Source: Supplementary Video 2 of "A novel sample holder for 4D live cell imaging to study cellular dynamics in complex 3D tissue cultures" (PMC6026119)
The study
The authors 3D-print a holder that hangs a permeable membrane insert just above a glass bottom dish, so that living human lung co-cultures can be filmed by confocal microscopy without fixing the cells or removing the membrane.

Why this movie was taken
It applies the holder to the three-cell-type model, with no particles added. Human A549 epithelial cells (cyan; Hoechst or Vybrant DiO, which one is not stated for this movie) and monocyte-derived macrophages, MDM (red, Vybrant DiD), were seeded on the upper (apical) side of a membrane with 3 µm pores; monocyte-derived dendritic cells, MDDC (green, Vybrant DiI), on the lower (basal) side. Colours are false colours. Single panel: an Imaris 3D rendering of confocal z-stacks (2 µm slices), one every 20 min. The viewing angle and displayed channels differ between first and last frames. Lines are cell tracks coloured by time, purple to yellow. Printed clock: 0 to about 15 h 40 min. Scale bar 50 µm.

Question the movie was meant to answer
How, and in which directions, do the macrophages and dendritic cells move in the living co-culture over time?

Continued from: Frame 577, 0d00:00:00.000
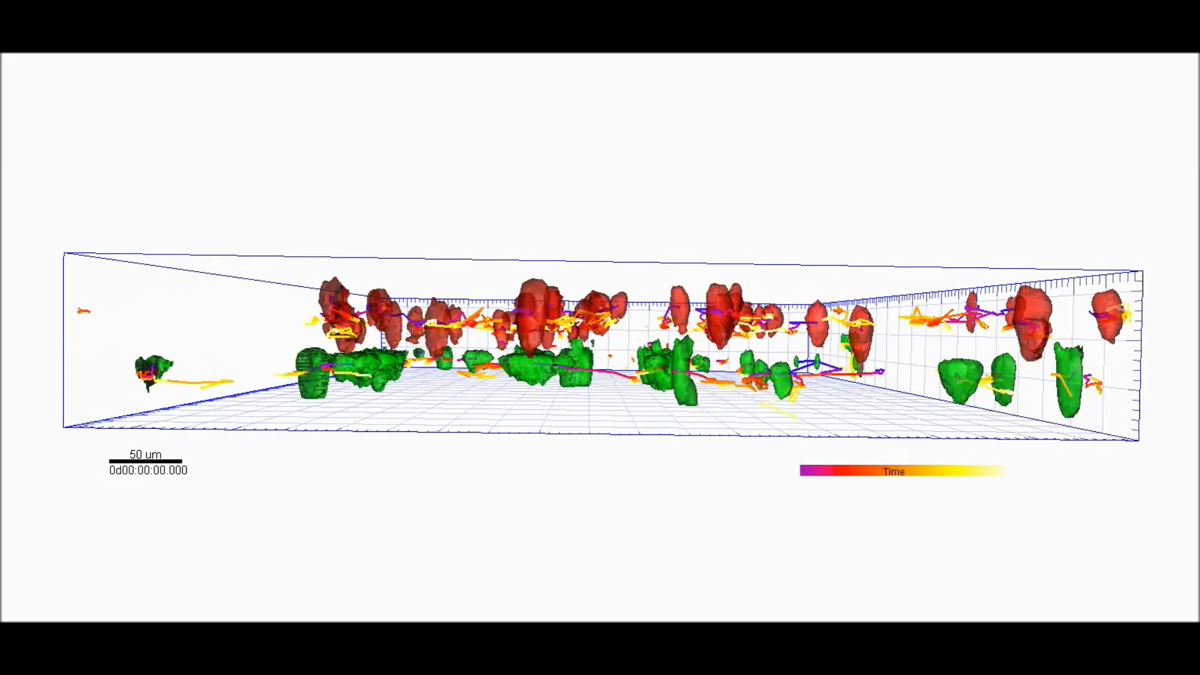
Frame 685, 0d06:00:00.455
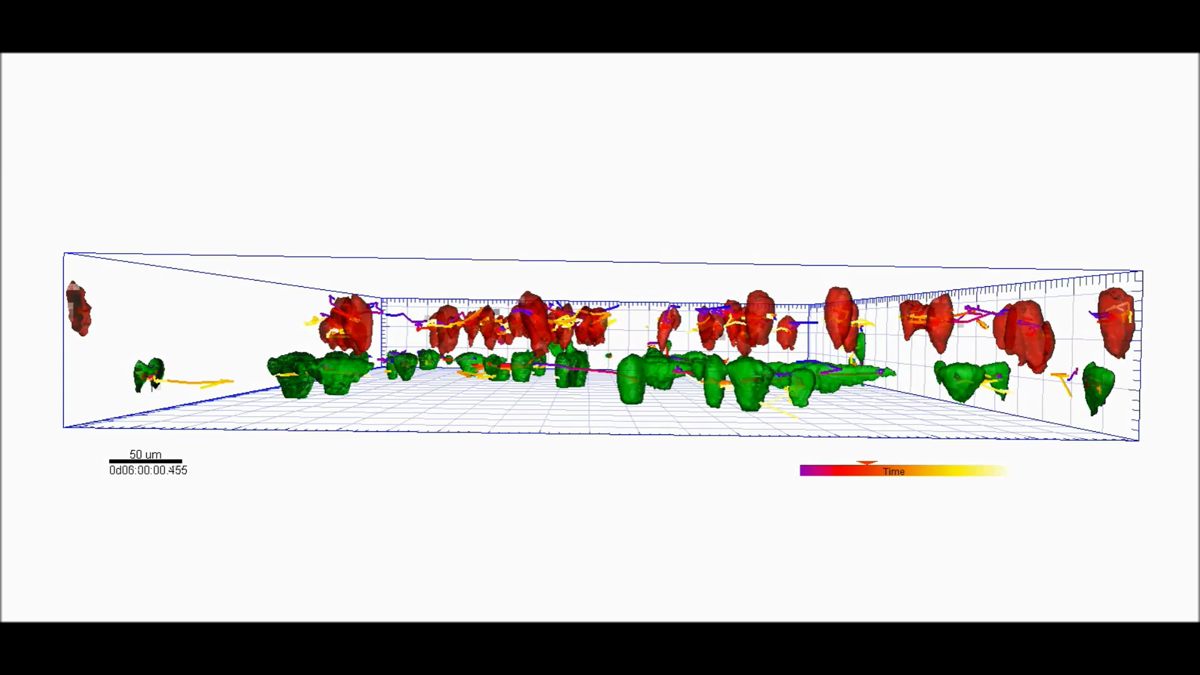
With the A549 cells hidden, the central MDDC can be recognised as a persistent lateral migrant. It glides along the underside of the membrane for about four hours, tracing one of the long straight tracks, then stops as a compact body. It stays at MDDC level throughout. This fits polarised, adhesive crawling followed by a pause, although a process pointing along the line of sight would be hidden. The MDM mostly shift and reshape within their own layer, and one enters at the side margin at MDM level by six hours.

Meanwhile, parts of both cell types reach into the gap between the layers. Behind the central MDDC's path, an upward MDDC lobe meets the lower ends of overlying MDM from about 20 min and stays among them for hours. Near the rear, the narrow upright MDDC piece present from the start still stands beside an MDM's lower end at six hours. In related triple co-cultures, MDM and MDDC build processes between epithelial cells and meet as a transepithelial network (PMC2770470), so such contact is plausible here, but stacked cells, dye crosstalk and axial blur are alternatives.

An isolated MDM lowers a tapering tail to the MDDC level by about four hours, is an oval again at five, and extends a thin tail once more by six, as a reversible probing process would. No cell body is seen passing between layers.

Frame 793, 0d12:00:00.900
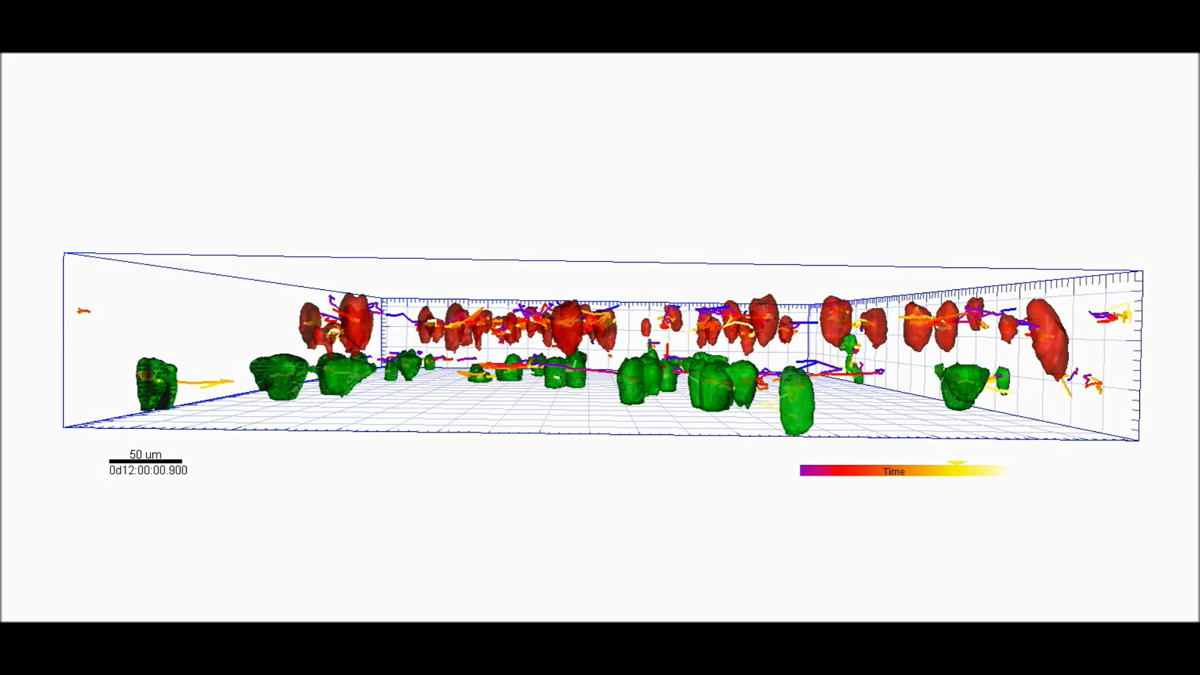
Beneath the membrane, the MDDC withdraw and rebuild protrusions while staying mostly in their layer. The thin MDDC stretch retracts mainly between six and seven hours and is compact by about eight. At the opposite side margin, a second MDDC body is present by ten hours and sits further inward near eleven, but is no longer separate at twelve. This is the same out-and-back crawl seen obliquely, and from the side it stays at MDDC level throughout, so the traffic is lateral.

The upright MDDC piece near the rear shortens by nine hours and stands tall again at twelve. That reversibility suggests a process extending and retracting, perhaps through a pore, more than a settled apical cell, although fluctuating detection or crosstalk could mimic it.

Thin MDDC signal lies near the large edge MDM's lower tip from about 7 h 40 min to 10 h 40 min and is gone by eleven, while the MDM elongates. The MDM's tip overlaps MDDC height, so the two could touch through the membrane, but perspective and axial blur could exaggerate its reach. No cell body visibly crosses.

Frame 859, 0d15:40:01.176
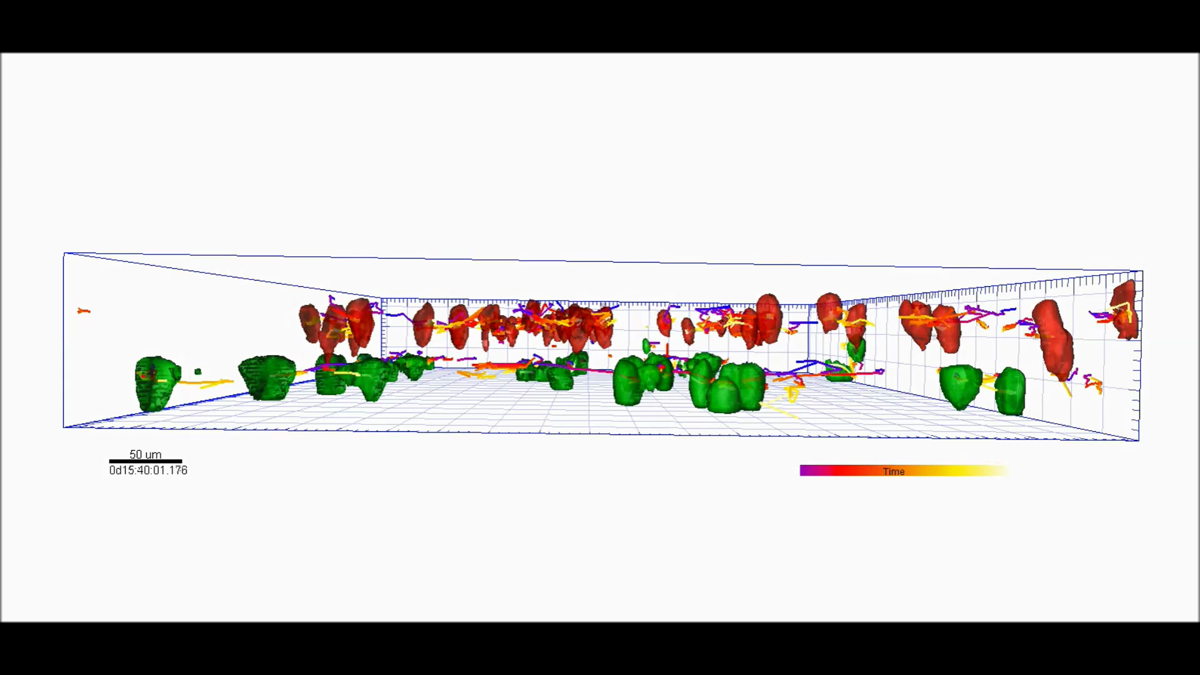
The co-culture ends with its two migratory populations still layered, yet thin MDDC signal keeps returning between them. The upright piece near the rear drops to a low body at 12 h 40 min, reappears as fragments by 13 h that grow by 15 h, and ends just beneath an MDM, above a flattened MDDC body. This matches the small pieces I noted when the A549 cells were shown. Recurrence in one place favours a process probing a pore over a settled apical cell, but dye crosstalk from that MDM or broken segmentation remains possible.

Toward the large edge MDM, two neighbouring MDDC bodies are both missing at 12 h 20 min, only the outer one is back at 12 h 40 min, and by 13 h both stand touching in their old places before they separate again. Cells that vanish and return to the same spot within 40 min were most likely not detected, rather than displaced; the same caution applies to the rear fragments. The large edge MDM's tip still overlaps MDDC height, but no cell body crosses; whole-cell migration therefore appears mainly lateral.

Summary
This co-culture models the airway wall: MDM share the apical level with A549 cells, and MDDC cling beneath the porous membrane. The movie replays one 15 h 40 min recording three times: obliquely, from the side, and from the side without A549 signal. Both immune types stay motile without added particles. The A549 patches shift only a micrometre or two laterally, while all layers sink together by roughly 5 µm, mostly before 6 h, which is sample or focus drift.

From 0 to 4 h, a central, elongated MDDC glides roughly 60 µm along the underside, then stalls; it shortens its leading process by about 8 to 9 h and barely moves afterwards. A neighbouring MDDC stretch contracts by about 8 h into a cluster of rounded bodies, and an elongated pair parts and rounds by the end. Other MDDC remain active: one enters at a margin at 9 h 20 min, touches the pair at 10 h 40 min and is back at the margin by 12 h. MDM mostly shuffle and reshape locally, with occasional longer excursions. Probably, actin-driven protrusion and adhesion alternate with retraction. The two layers persist throughout, although thin MDDC signal repeatedly appears between them near the rear.

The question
The movie answers this partly. Both cell types move mainly laterally, within their own layers and without an obvious common direction. MDM tracks are mostly short and tangled; some MDDC make straighter runs of tens of micrometres. The oblique 0 h and 15 h 40 min frames show the lateral paths. The side views, especially the 0 h frame with A549 hidden, show two track bands, bridged only by short vertical pieces near the rear, and the 15 h 40 min frame shows the layers persisting. No cell body visibly crosses. Population speeds and directional bias are not quantified, 20 min intervals can miss fast movements, some cells drop out and return between time points, and axial blur leaves fine processes in pores unresolved.

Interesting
First, MDDC and MDM approach each other across the barrier. An edge MDDC tip meets an MDM within the first hour and withdraws by 2 h, and upright MDDC signal near the rear, present from the start, shortens by 9 h, is tall at 12 h, drops at 12 h 40 min and returns in pieces by 13 h. A companion close-up (Supplementary Video 3), apparently of the same recording, shows an MDM tip overlapping an upward MDDC process at 40 min, and related co-cultures form a transepithelial network (PMC2770470). Confidence that these are true contacts is moderate to low, since crosstalk, blur or segmentation could mimic them. Single-dye controls, membrane labelling and finer z-sampling would test this, as would membranes with pores too small for processes.

Second, several MDDC shift from elongated to compact shapes. This is clear for individual cells, but its cause is uncertain: pausing, clustering, maturation or phototoxic stress. Test with reduced light, viability and maturation markers, and actin labelling.

Third, the large edge MDM reaches MDDC height while its body stays apical, perhaps probing between A549 cells. Confidence is low because perspective and axial blur exaggerate reach. Labelling junctions and the membrane, then imaging orthogonal sections or correlative electron microscopy, would locate its tip.

